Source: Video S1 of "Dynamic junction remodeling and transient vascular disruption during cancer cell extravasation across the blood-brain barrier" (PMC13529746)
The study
The authors made a knock-in zebrafish line, Ki(cdh5-eGFP), in which eGFP is fused to the C-terminus of endogenous VE-cadherin, an adherens junction protein of endothelial cells. They film junctions in brain vessels of living larvae, both in normal development and after injecting human cancer cells into the circulation.

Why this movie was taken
It is part of testing the new line during normal vessel growth; no cancer cells are involved. It shows sprouting angiogenesis in the brain of a 60 hpf Ki(cdh5-eGFP);Tg(kdrl:ras-mCherry) larva. Green is VE-cadherin-eGFP; red is mCherry on vascular endothelial cell membranes; overlap looks yellow. Single merged panel, confocal (z-steps of 1 µm), embedded in agarose. Frames are 20 min apart; the printed clock (hh:mm) runs from 00:00 to 03:40. Scale bar 20 µm. A white arrow is drawn on frames; the movie caption does not explain it.

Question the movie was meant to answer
How does a sprouting brain vessel, led by an endothelial tip cell, behave over time, and where is the VE-cadherin signal as it does so?

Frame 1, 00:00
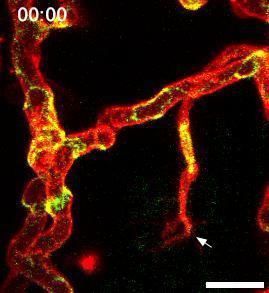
Endothelial cells of the 60 hpf larval brain are extending a new branch from a vessel that already exists. In sprouting angiogenesis generally, VEGF draws out a tip cell that explores with filopodia, while Notch signalling keeps the cells behind it as stalk. VE-cadherin binds neighbouring endothelial cells together and links to their actin, so a sprout can lengthen, exchange cells and later open a lumen without breaking apart. Because the eGFP is on the endogenous protein, it reports where that adhesion machinery lies, while ras-mCherry shows the whole cell surface, including protrusions that carry no junction.

The sprout is already well advanced, reaching roughly 45 µm from its parent vessel. Its tip cell spreads thin, branched protrusions into the avascular tissue near the arrow and touches no other vessel in view. VE-cadherin is concentrated in a long stretch of the stalk, about 18 µm, and is scarcely detectable at the leading end. That stretch is probably where the tip cell and a stalk cell overlap, though without a nuclear marker the cells cannot be counted. The stalk is thin with no resolvable lumen, whereas the parent vessels are wide tubes with VE-cadherin drawn out as lines and loops along cell borders. The movie will test whether the tip advances, retracts or connects, and whether VE-cadherin follows.

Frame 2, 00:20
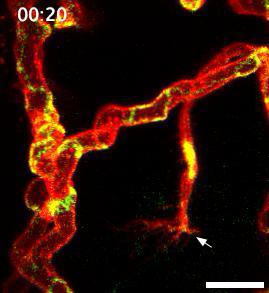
The tip cell is changing where it explores, without carrying the sprout forward. Its angled fan of protrusions has been replaced by a long lateral process, clear for about 15 µm and fainter beyond, plus short filopodia around the end. The process points toward the large neighbouring vessel but still falls short of it. The front of the stalk has barely moved, so 20 min is enough to rebuild protrusions, probably by actin assembly at some sites and withdrawal at others, while net advance lags.

Behind it, VE-cadherin has condensed from about 18 to 13–14 µm into a thicker, brighter stretch. The end nearer the parent vessel has moved about 6 µm forward and the leading end about 2 µm, so the junction has shortened and also shifted toward the tip. That fits the two cells sliding to reduce their overlap, or actomyosin tightening the junction; a turn of the stalk could also contribute. The long process carries no detectable VE-cadherin, but a weak cluster has appeared where the protrusions meet the stalk. With no endothelial partner visible there, it may be an intracellular or unpaired surface pool. The parent vessels' junctions keep broadly the same layout.

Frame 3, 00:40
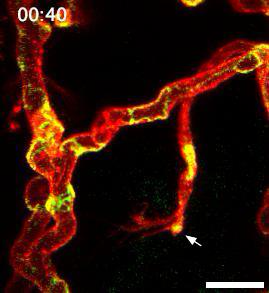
The tip cell is committing its exploration to one side. The short filopodia on its far side have withdrawn, while the lateral process has become two or three branched protrusions, traceable for about 20 µm toward the large neighbouring vessel but still well short of it. The end of the stalk has bent about 3 µm the same way with almost no forward advance, so the sprout is probably turning. A local guidance cue, or pull from protrusions gripping the matrix, could each cause this.

The weak VE-cadherin cluster seen at the front at 00:20 has grown into a compact, nearly twice as bright spot 3–4 µm across where the protrusions meet the stalk. There is still no endothelial partner visible, so the cell may be gathering an intracellular or unpaired surface pool as it reshapes; membrane folded by retracting filopodia could add to it, and a contact hidden in depth cannot be excluded. The stalk junction stays near 13 µm in almost the same place, so its earlier shortening has paused.

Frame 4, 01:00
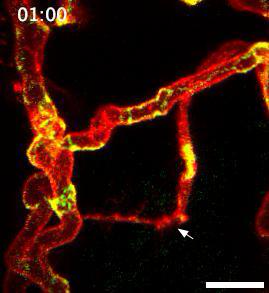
The tip cell has probably found a partner: one thin process now spans about 34 µm and reaches the wall of the large neighbouring vessel. At 00:40 its protrusions could be followed for only about 20 µm, so the gap closed within 20 min while most side branches withdrew or merged, leaving only a faint short one. Its straightness suggests tension between two anchored ends. The front of the stalk has drawn back about 3 µm toward its own parent vessel and lies no nearer the target than before, so the thin process, and not the body of the sprout, has bridged the gap.

No VE-cadherin is detectable along the process or where it meets the vessel, although the target vessel has a junction-rich patch a few micrometres away. Membrane contact may therefore precede visible junction assembly; in zebrafish trunk vessels, touching tip cells form a junctional spot that then turns into a ring (PMC8380458). Passing at another depth remains possible.

The compact spot at the bend has shrunk to about a quarter of its area and roughly half its brightness, which favours a transient pool over a lasting contact there. The stalk junction remains near 13 µm, so reaching across has not required it to rearrange visibly.

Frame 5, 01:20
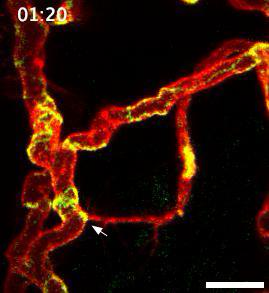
The sprout has now made an adhesive contact with the neighbouring vessel: VE-cadherin, undetectable there at 01:00, forms a bright patch about 4 µm long where the tip cell's process meets the wall. This strengthens the case for real contact and places visible junction assembly within about 20 min of first touch. The patch adjoins the vessel's existing junctions, which have changed from a mottled area to clearer outlines, so the target cells may have extended or shifted a border to the contact as well as both sides clustering new cadherin.

The vessel wall now bulges about 2 µm toward the sprout, consistent with the junction bearing tension from the process or with the target cell reaching out. The process is no wider than before, still about 2 µm, but its ras-mCherry is brighter and less beaded, so the tip cell may be starting to stabilise it with membrane. Exploration has not stopped: a filopodium about 10 µm long leaves near the bend. The small VE-cadherin spot at the bend has stayed as it was at 01:00. The stalk junction is nearly unchanged.

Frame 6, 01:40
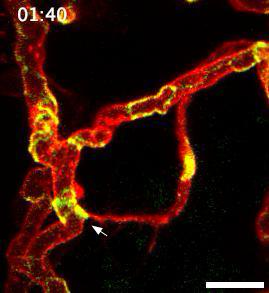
The new connection is being reinforced. VE-cadherin at the contact has grown from about 4 µm to a solid wedge 6 µm or so long, joined to the target vessel's own junctions, whose outlines have rearranged again. Growth over a second interval argues against a chance overlap in depth. Both cells are probably adding cadherin as their membranes overlap more, with actin stabilising it; the patch is not resolved as a ring.

The tip cell is also filling in behind its contact: the sharp bend has rounded and the thicker part of the sprout now reaches further round it, while the rest of the process stays thin with no visible lumen. The VE-cadherin spot at the bend is gone, so it was transient; whether its protein moved to the contact cannot be told. One filopodium persists.

Just beside the contact, a rounded, mCherry-bright and VE-cadherin-poor body 3–5 µm across now lies against the target vessel. It may be a bleb or short protrusion of that vessel, or a separate fragment, since a similar bright body lay in the tissue at 00:00. The bright stalk junction has shortened to about 10 µm, leaving a thin tail toward the parent vessel.

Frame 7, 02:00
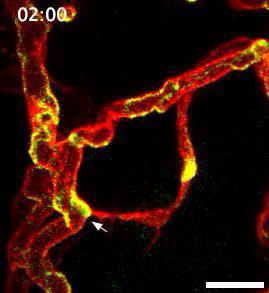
The tip cell and target vessel are enlarging their shared junction. The solid VE-cadherin patch at the contact now extends about 11 µm, up from 6, and the wall is drawn into a cone toward the sprout. The added length runs along a stretch of wall where the target vessel already had a thinner border at 01:40, so that border has probably thickened and merged with the contact. The bright body that lay there is gone. The mottled VE-cadherin that crossed the target vessel has largely cleared, leaving the contact and a border on the opposite wall. Existing junctions may therefore have been remodelled into the contact, alongside new clustering, but the two sources cannot be separated.

The tip cell also appears to be shifting its bulk forward: the segment just ahead of the stalk junction has thinned from about 4 to 2–3 µm, while the bend has swollen into a triangle that still bears a filopodium. The bright stalk junction has compacted further, to 8–9 µm, and its tail toward the parent has faded without vanishing, consistent with shrinking overlap or junctional contraction. The process remains thin, without a resolvable lumen, so the connection looks adhesive but not yet perfusable.

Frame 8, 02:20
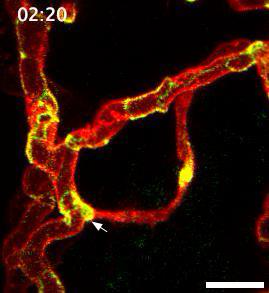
The tip cell has stopped exploring and is consolidating its connection. The last filopodium and the triangular swelling at the bend are gone, and the process has thickened to roughly 4 µm, nearly even from bend to contact. The cell is probably redistributing membrane and cytoplasm into the bridge, though no lumen is resolved.

The contact junction has lengthened little, but its area has risen by about a third and it is being reshaped. The end facing the sprout has become a rounded patch about 5 µm across, with a less intense centre, hinting that the clustered VE-cadherin may be opening toward a ring. On the target vessel a VE-cadherin loop again links the contact to the opposite border, so the clearing at 02:00 was not lasting.

The stalk junction's bright core is about 7 µm long, but the line running back from it toward the parent has strengthened, so compaction may be ending. Where the stalk leaves the parent vessel it has flared into a funnel with a dimmer interior, possibly the parent's lumen starting to push into the sprout. Along the parent vessel, a narrow neck has widened into a continuous tube, perhaps by lumen inflation.

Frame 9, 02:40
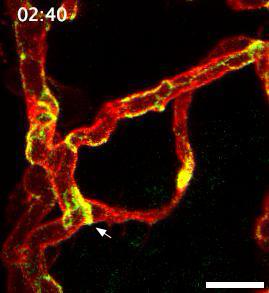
The tip cell is turning a narrow attachment into a broad base. Where the process met the target vessel about 3–4 µm wide at 02:20, it now flares to about 8 µm, with ras-mCherry outlining two diverging edges around a dimmer interior. This could be the first luminal pocket, or simply the cell spreading along the wall; no blood marker separates these. In zebrafish trunk vessels, contacting tip cells form such a pocket before it joins the main lumen (PMC8380458). The dim interior narrows out toward the bend.

VE-cadherin has spread with the base, from a rounded patch at the cone's tip into a dense band about 14 µm long. The band crosses the base of the flare, so any pocket still looks closed off from the target's lumen. The cone has flattened, probably because tension is shared over a wider junction. The band may be a ring seen edge-on, but the opening suggested at 02:20 is not confirmed.

At the sprout's other end, the stalk next to the parent has widened from about 4 to 5 µm and its interior has dimmed between two edges, so a lumen is probably extending in from the parent. The stalk junction's core has lengthened from about 7 to 9 µm, with a stronger line behind it, so compaction has reversed. Faint, short protrusions appear beneath the bridge, and part of the parent vessel has narrowed again.

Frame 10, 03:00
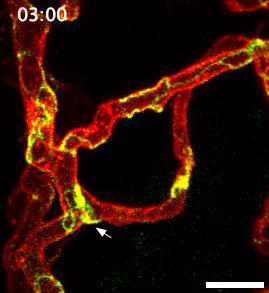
The tip cell's bridge is probably opening into a tube. Its width has grown from about 3–4 to 5–6 µm, and ras-mCherry now outlines two separate edges around a dimmer interior from the contact to the bend, favouring the luminal pocket suggested at 02:40 over simple spreading at the base. No VE-cadherin line runs along the bridge, so one cell may be hollowing; in other zebrafish vessels, blood pressure can push a lumen through a single cell this way (PMC7603353). Blood flow is not visible here.

Both ends' junctions change as it widens. At the contact, the lower part of the VE-cadherin band has loosened and sent a foot a few micrometres along the bridge's edge, though no clear ring is resolved. The stalk junction has gone on stretching and has split: a small loop opens at its bridge-facing end, and a stronger line extends toward the parent. The segment just ahead has filled out to about 6 µm, and the stalk behind keeps its dimmer interior, so lumens now seem to approach the bright core from both sides. It stays narrow between them, probably one remaining barrier to a continuous lumen. The faint protrusions are gone.

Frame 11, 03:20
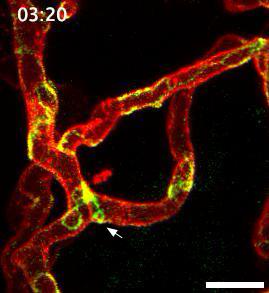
The sprout has probably inflated into a tube along nearly its whole length. The bridge has widened from about 5–6 to 8 µm, with smooth edges and a dim interior, and the stalk toward the parent has gone from about 5.5 to nearly 8 µm. Widening on both sides of the stalk junction fits pressurised lumens, though blood flow is not visible.

The compact stalk junction has opened: its VE-cadherin now lies mainly along the two walls of a loop about 14 µm long, with a dimmer middle. The two cells have probably kept their adhesion while their junction was stretched by a growing lumen. The way through is not clearly open, because a ras-mCherry line still crosses the stalk at the parent-facing end of the loop; it could be a membrane partition or an overlapping cell edge.

The contact is opening less evenly. Its upper part remains a dense wedge, while the lower part has separated into strands and a small ring about 4 µm across. A membrane line also crosses this joint, so continuity with the target lumen is unproven. In the target vessel beside it, a closed VE-cadherin ring has grown from about 5 to 7 µm across, so its own cells are rearranging too.

A mCherry-positive piece about 7 µm long appears beside the contact, possibly a shed endothelial fragment or a protrusion attached at another depth.

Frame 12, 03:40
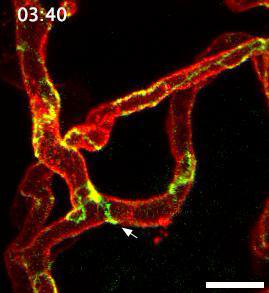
The sprout is probably opening into its target. The ras-mCherry line that crossed the joint at 03:20 has largely disappeared, leaving one dim interior from the target vessel into the bridge, now about 9 µm wide. The barrier membranes there have probably been cleared or pushed aside as the lumens met, though flow is not visible and a thin partition could remain.

VE-cadherin stays as that opening forms. The dense wedge persists on the inner side of the joint, while the small ring has given way to a strand crossing the tube and a short foot on the opposite wall, about 2 µm farther from the wedge. This fits a clustered contact stretched into a border encircling the tube, although no complete ring is resolved there.

The other end is less settled. The stalk toward the parent is a wide, dim tube, but part of the ras-mCherry line still crosses where it meets the stalk junction, so a lumen continuous with the parent is not shown. That junction remains about 14 µm long but now follows one wall and then crosses diagonally, so the cells are still rearranging.

The mCherry-positive piece beside the contact is gone. Small pieces now lie outside the bend, possibly shed membrane or retracting protrusions.

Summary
Endothelial cells of the larval brain built a new cross-connection between two vessels in under four hours. The tip cell explored with protrusions that were rebuilt within 20 min (00:00–00:40), while the sprout hardly advanced. One lateral process then reached the neighbouring vessel (01:00), and VE-cadherin appeared at the contact by 01:20. That junction became an 11 µm patch (02:00), partly along an existing border of the target vessel, and spread across a broad base (02:40). The last major exploratory filopodium withdrew and the bridge thickened by 02:20.

Behind the tip, the VE-cadherin-rich stalk junction compacted from about 18 to 8–9 µm by 02:00, then lengthened again from 02:20–02:40. The stalk near the parent began to flare and dim inside at 02:20–02:40, and a pocket appeared at the contact at 02:40, so lumens probably advanced from both ends. In other zebrafish brain capillaries, lumen formation likewise starts about 2 h after contact (PMC6242933). By 03:40 the sprout was a tube up to 9 µm wide. Cadherin adhesion linked to actin would let cells stay joined while protrusive force, tension and probably luminal pressure reshaped them. The final frame suggests an open joint with the target, but a membrane line still crosses the stalk and blood flow was not visible.

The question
The movie answers this clearly for one sprout's behaviour and partly for its junctions. The tip cell explores, turns sideways, touches the neighbouring vessel (00:00–01:00), then consolidates and probably lumenises (02:20–03:40). VE-cadherin stays enriched in the stalk throughout and is scarce in exploring protrusions, apart from a transient spot at their base (weak at 00:20, brightest at 00:40, gone by 01:40). It appears at the new contact at 01:20, strengthens (01:40–02:40), and ends as a wedge and strand at the joint (03:40). The arrow follows the leading end, then the contact region. Cell number, a complete ring at the new joint, a through lumen and perfusion remain unresolved, and 20 min intervals blur the order of contact and clustering.

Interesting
First, the stalk junction compacts and moves about 11 µm away from the parent vessel by 02:20, then reopens to about 14 µm as the tube widens. Its total VE-cadherin signal changes by less than a quarter, so the cells may store adhesion in a compact overlap and redistribute it around the lumen. Lengthening begins as the parent-side stalk starts to open, before the bridge widens. I am confident of the shape change, less of the cause. Junctional myosin inhibition, or stopping the heart reversibly, would separate contraction from pressure.

Second, the target vessel may help build the contact: its junctions rearrange from 01:20, its wall forms a cone, a ring within it enlarges by 03:20, and by 03:40 a VE-cadherin strand lies several micrometres out along the bridge. Target cells may be moving into it, though tissue shift could contribute; confidence is moderate to low. Mosaic photoconvertible VE-cadherin and nuclear labels would show whose protein and cells these are.

Third, the bridge shows no lengthwise junction line while opening, suggesting that one cell hollows. Confidence is moderate, because weak junctions could be missed. Single-cell labelling, an apical membrane reporter and an injected blood tracer would test this.

